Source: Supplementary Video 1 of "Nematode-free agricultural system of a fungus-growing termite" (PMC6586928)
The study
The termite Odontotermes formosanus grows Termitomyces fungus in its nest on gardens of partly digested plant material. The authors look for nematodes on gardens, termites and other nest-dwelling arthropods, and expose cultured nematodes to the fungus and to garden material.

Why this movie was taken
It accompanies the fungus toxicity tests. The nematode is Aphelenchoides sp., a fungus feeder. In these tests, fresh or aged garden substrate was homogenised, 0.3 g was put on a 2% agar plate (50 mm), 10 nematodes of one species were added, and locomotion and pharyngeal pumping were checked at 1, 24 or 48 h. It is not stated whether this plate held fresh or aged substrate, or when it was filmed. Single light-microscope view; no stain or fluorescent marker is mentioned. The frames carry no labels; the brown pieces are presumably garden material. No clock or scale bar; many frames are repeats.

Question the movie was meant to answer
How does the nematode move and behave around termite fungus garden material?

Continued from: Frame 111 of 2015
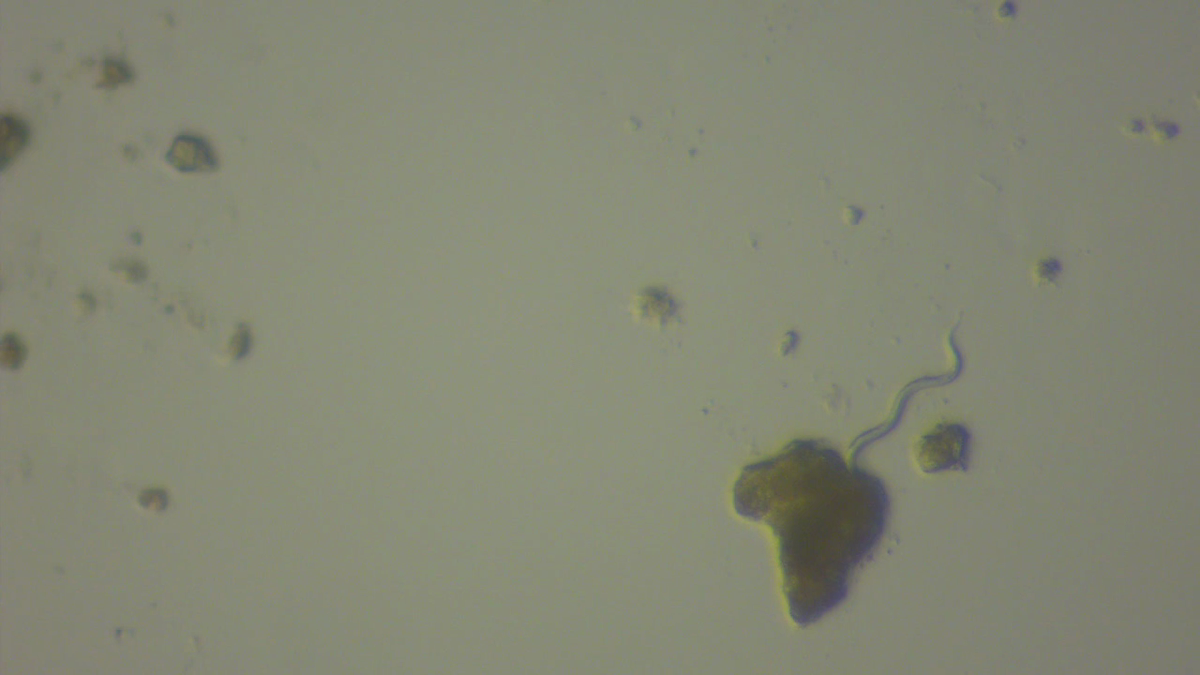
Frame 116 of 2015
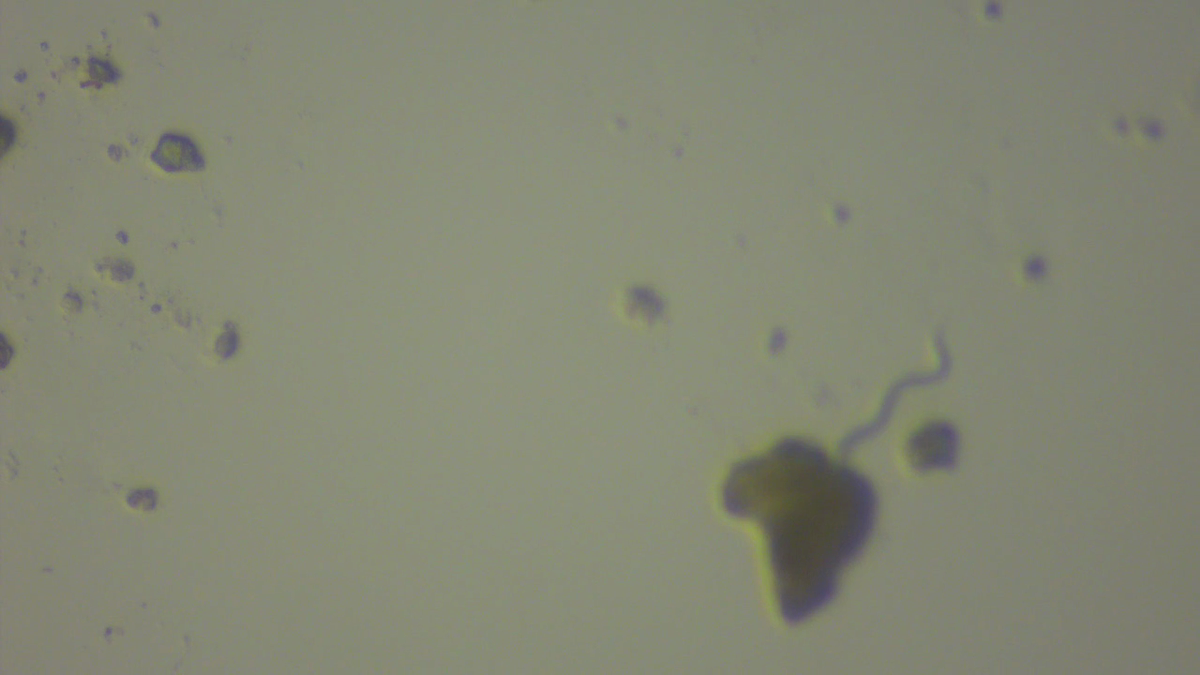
The worm is holding its position and posture at the garden, with no movement that stands out from the drift of the plate and another loss of focus. Its alternating bends keep the same spacing relative to the large fragment and the smaller piece beside it, and the worm has not backed out. Creeping of a fraction of a body width would be lost here, because the fine end that would show it has faded.

The fine tip, probably the tail, seems shorter only because its thinnest part fades in the blur. The small arch at the garden is still there, but a slight bend of the hidden end would now be missed. The continued contact does not explain itself: a fungus feeder may stay put while probing or feeding, but a resting or partly impaired worm could do the same. Stylet and pharyngeal pumping remain unresolved.

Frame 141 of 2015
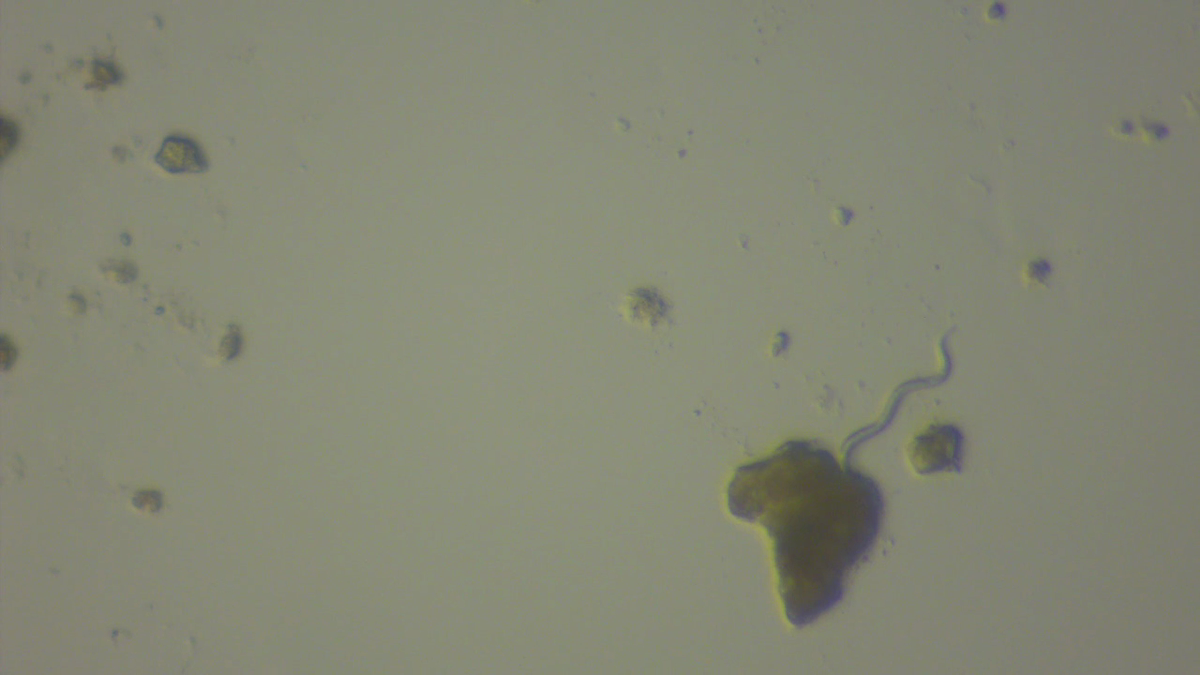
The worm is creeping toward the garden, slowly but measurably. Compared with the sharp view at about frame 113, its tapered end has drawn in by roughly half a body width, the outermost bend has shifted inward with it, and less of the body shows outside the notch. The arch at the notch has risen a little, while the middle bends keep their places relative to the two fragments, which have not moved. Part of the change in sharpness is focus, but equally sharp views on either side show the displacement.

A body that slides through fixed middle bends while both ends change is what a gripping crawl looks like, so the muscles on the two sides are probably taking turns along the body. The sharper view also shows a smooth body of even width with two clear edges, without obvious collapse or shrivelling, so the body cavity probably still holds the pressure that body-wall muscle works against. The end at the garden, probably the head, drops steeply into the notch and disappears at the fragment's edge. This would suit a fungus feeder pressing in toward hyphae, but partial impairment could also make it slow, and stylet and pumping are out of view.

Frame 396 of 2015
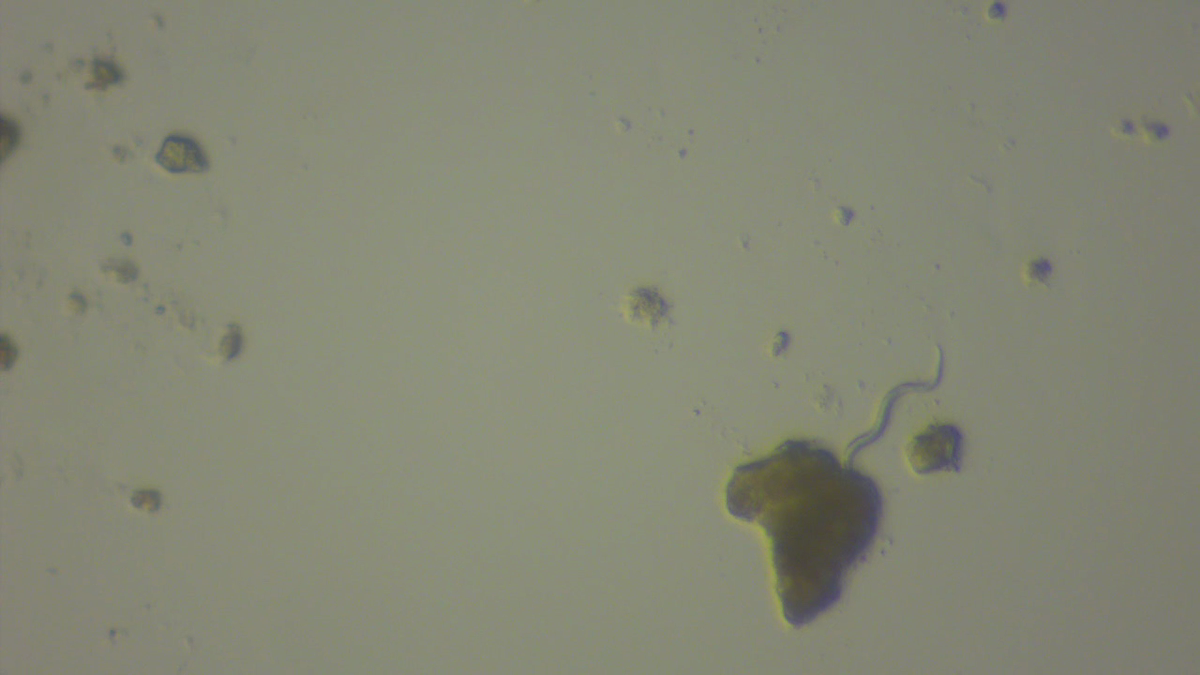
The worm keeps creeping toward the garden at a very slow pace. Little by little, the fine far tip draws in by roughly two body widths and the outer bend follows it, while the fragment and its neighbour hardly move. Less of the body now shows outside the fragment, so the garden-side end has probably slipped farther under or into it, although some of the shortening could come from tighter bends. The arch at the notch first stands at its tallest, then opens and sinks by most of a body width.

The outward flick at the tip also disappears, leaving the last stretch nearly straight, while the bend before it sharpens. A bend running off the trailing end is expected in a forward crawl, in which bends pass from head to tail, as measured in C. elegans on agarose (PMC4277086), so body-wall muscle on the two sides is probably still alternating. With the tapered end trailing, a head at the garden becomes more likely. Pushing in would suit a fungus feeder seeking hyphae, but such slow progress also fits partial impairment, and feeding and pumping remain unseen.

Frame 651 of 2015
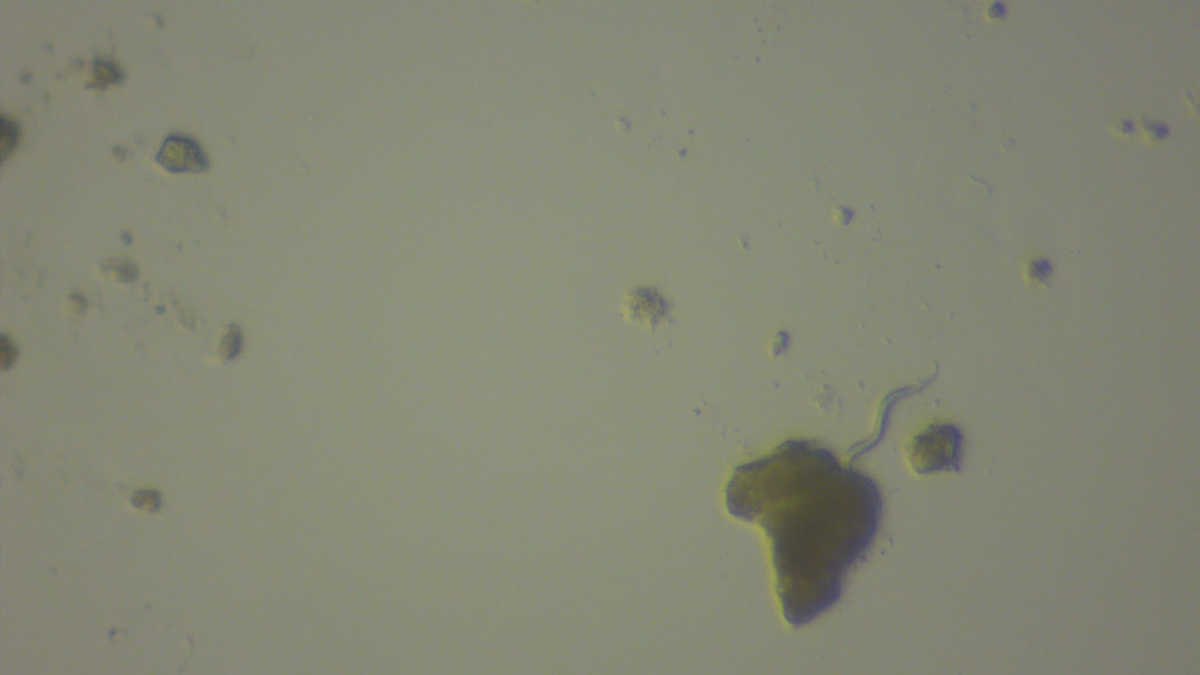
The worm is still easing headfirst toward or into the garden, very slowly and with a quiet phase. The fine far tip, almost certainly the tail, barely moves for about a hundred frames early on, then draws in again, by roughly one and a half body widths in all, and less body shows outside the notch, while the fragment and its neighbour stay put. The hidden end has therefore probably advanced under or into the fragment, although its path there is unseen.

The middle bends stay nearly fixed on the agar as the tail end slips inward, and the outermost bend opens as the body leaves it. This is how nematodes crawl with good grip: the body slides through its own curves, so each wave of muscle contraction travels tailward along the animal. The arch at the notch also flattens, so muscle there is probably changing its bend as the front moves.

Nerve and muscle are thus probably still coordinated, but such slow, uneven progress could reflect resistance from the fragment, food searching or partial impairment.

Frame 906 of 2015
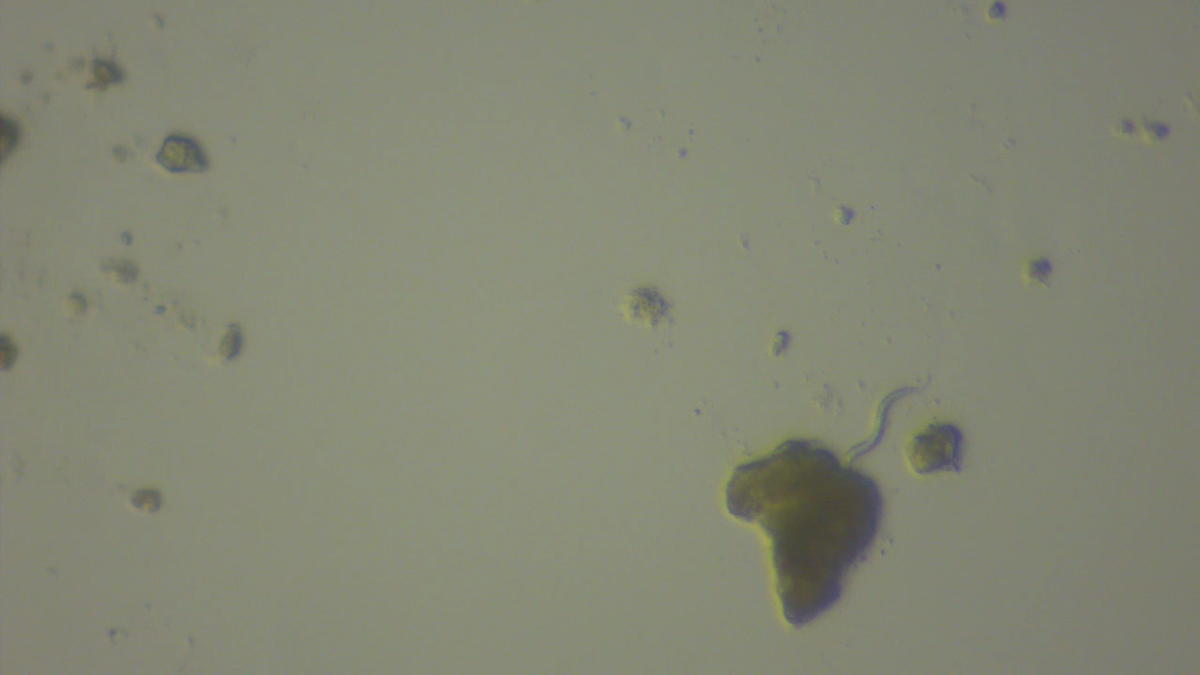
The worm keeps creeping toward or into the garden, but with one small backward step. Its tail draws in by roughly one to one and a half body widths overall. A little past the middle of the interval, around frames 800 to 835, it slips back out by about a quarter of a body width and the arch at the notch bows outward, before the advance resumes. The main fragment and the smaller piece beside it stay put, so this is the worm's own movement.

At about the same time, the thin margin on the far side of the fragment changes slightly in one small spot, while the rest of its outline stays as it was. The hidden front has probably come close to that margin and pressed on it, since the body that has entered is not much shorter than the distance across. That would explain the brief step back, although the front itself is not visible.

The middle bends again mostly hold their places on the agar, and the outermost bend becomes a rounder arch as the tail slides in behind it, so muscle near the tail is probably still changing which side is contracted. Movement both ways argues against complete paralysis, but fits foraging against resistance as well as partial impairment. Feeding and pumping remain unseen.

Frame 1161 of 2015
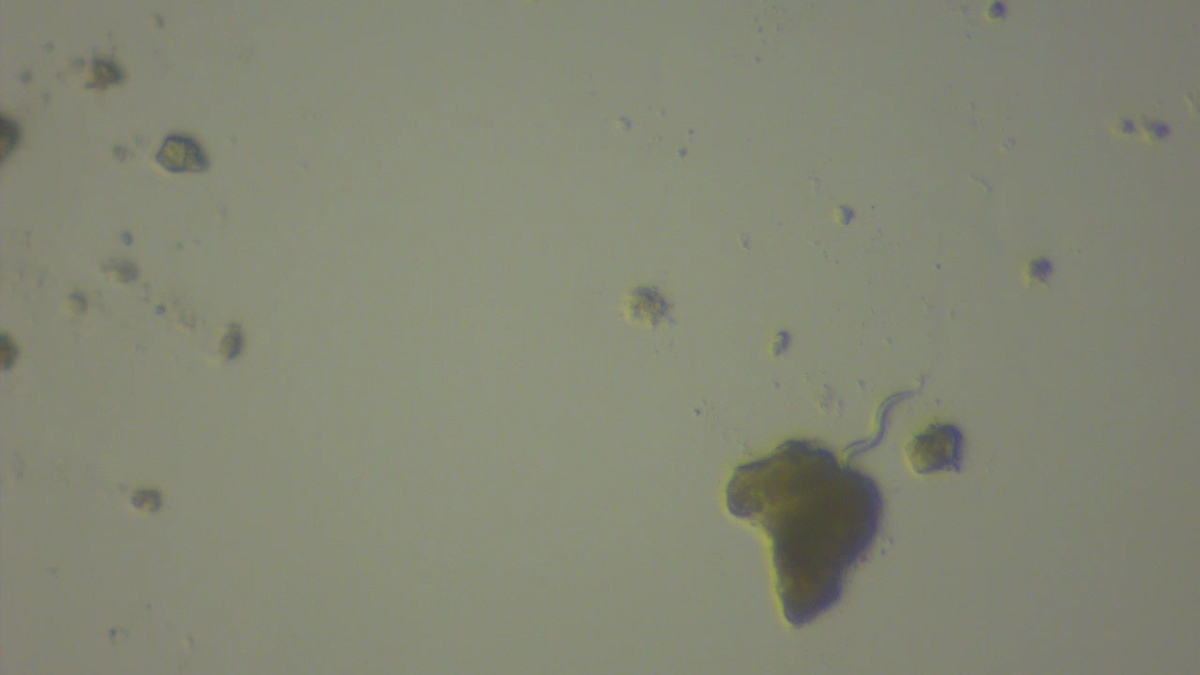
The worm advances, then backs up, and probably shows its head on the far side of the garden fragment. Until about frame 1025 the tail keeps drawing in, by about three quarters of a body width. From about frame 1030 a small, blunt tip then shows under the lobe on the far side, opposite the notch, and sweeps along the edge until about frame 1065. As it does so, the tail slips back out by roughly half a body width and then holds, its fine tip turned up away from the garden. Only part of the advance is left by the end.

The tip is probably the head reaching the far edge: it moves in step with the tail, and the length of body that has entered since the start, about eight body widths, is close to the distance across the fragment. It then withdraws from view, while smaller changes continue along that edge and a little of the loose material there stays displaced. The stretch entering the notch bows into a small arch, as expected if the hidden front pulls back and pushes body out behind it.

Nematodes commonly reverse and try another direction after meeting a boundary, so search behaviour is a likely reading. Reversal also needs the motor circuit to switch direction, which argues against whole-body paralysis. Open agar, an obstacle or an unpleasant substance could each have turned it back, and feeding and pumping remain unseen.

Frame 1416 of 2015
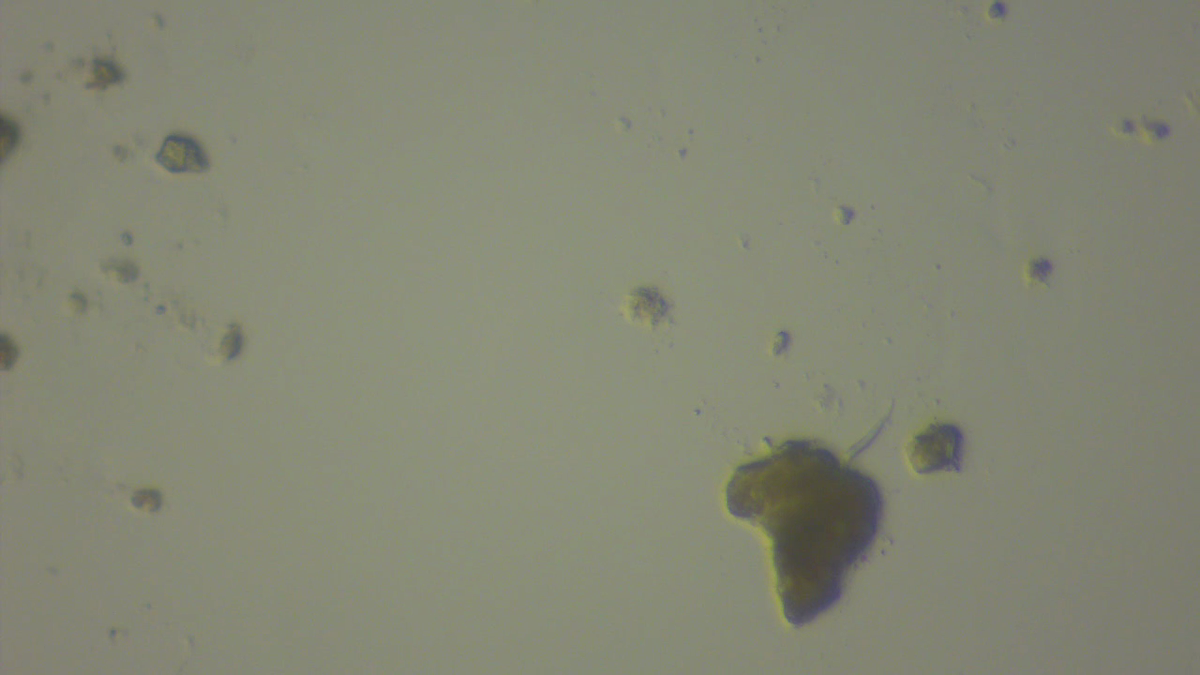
The worm has resumed its advance into or beneath the garden, so the backward step was temporary and lasting obstruction of the front is less likely. Its tail draws in by nearly three body widths with no clear reversal, and only a short rear portion remains outside the notch.

The exposed body no longer simply slides through fixed curves. The arch at the notch and the bend beyond it open progressively, leaving a nearly straight, slanting rear. Muscle on the inner sides of those bends is probably relaxing as the wave passes, or the hidden front, gripping the fragment, may be pulling the rear taut. Straightening alone could suggest failing muscle, but continued travel argues against whole-body paralysis.

Late on, from about frame 1407, a blunt rod narrower than the exposed body pushes out by about one body width on the other side of the fragment's crest. It is probably the head emerging again, now at a different edge from the lobe where a tip showed earlier, which suggests that the front has turned beneath the fragment and is searching along its margins. No mouthparts are resolved, so feeding and pumping remain unseen.

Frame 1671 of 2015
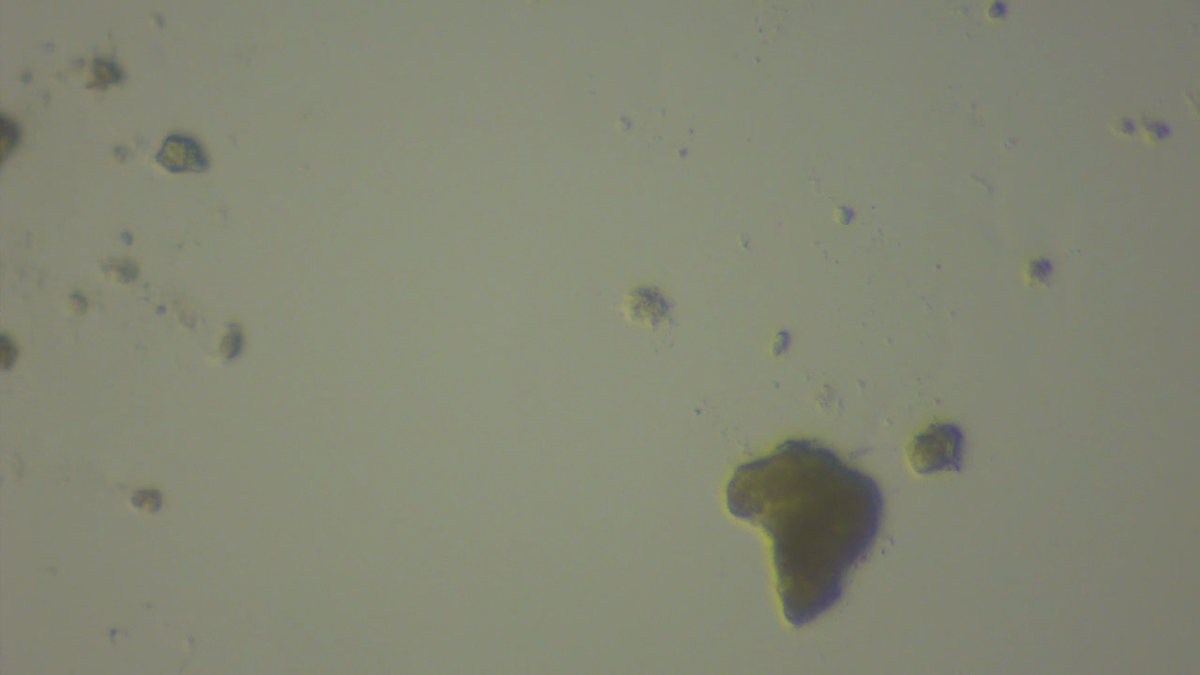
The worm draws almost its whole body into or beneath the garden after its front pulls back from the far edge. The blunt projection, probably the head, swings against the fragment's crest and disappears by about frame 1429, after roughly twenty frames in view. Over the same stretch the exposed rear bows and the tail tip holds its place. The head and tail are thus probably moving in a linked way, with the front turning back under cover. Then the tail slips in by more than four body widths, with no reversal visible, until only a short, faint, tapering piece, about three body widths long, lies outside the notch.

The rear swings from a steep slant to nearly flat as it shortens. Its own muscle may be bending it, or the front may be towing it along a hidden path. The fragment as a whole keeps its place, but near the end the bright cleft beside the entry begins to close and darken, so the body may be gathering there or loose material may be settling.

No other part emerges, so the body is probably folded underneath or threaded inside. Entering garden material and turning back from open agar suit a fungus feeder, or shelter seeking, and argue further against paralysis. Slowed movement remains possible, and feeding is unseen.

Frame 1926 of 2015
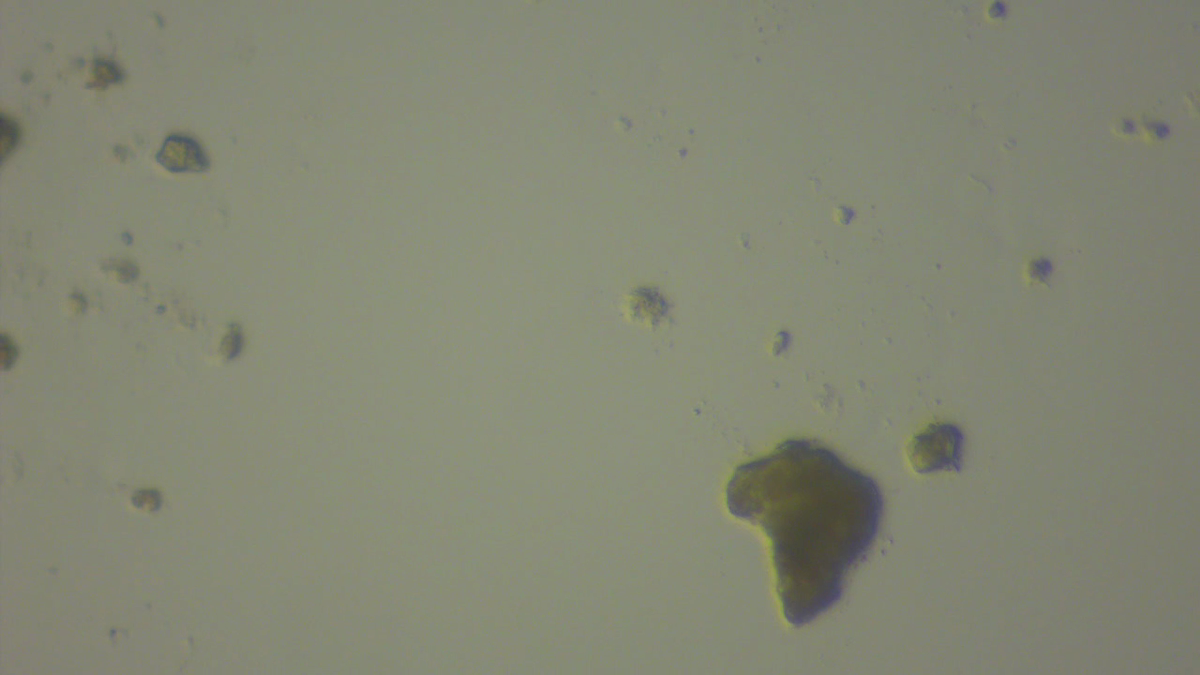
The worm completes its entry into or beneath the garden early in this interval. The last tapering piece of tail swings flatter, comes to lie against the fragment's edge and fades from view by about frame 1745. It seems to be turned sideways onto the edge as much as drawn straight in. Muscle in the hidden body, or in the tail itself, was therefore probably still moving the animal at that point. No part of it then reappears around the visible outline, so the worm has not crossed straight through or backed out where it entered.

The fragment keeps its position, but its outline changes at the entry. The open cleft where the worm went in finishes closing by about frame 1690, just before the tail disappears, and stays closed. While the tail is vanishing, the thin far margin also changes faintly, so the hidden front may still be active there. After about frame 1800 little or nothing changes, and the worm could be resting, feeding or becoming impaired.

The movie thus shows slow, sustained entry, probably headfirst, with muscle control kept until the worm disappears. That argues against complete paralysis up to then and fits foraging or shelter seeking, but does not show that garden material is harmless. Feeding and pumping remain unseen.

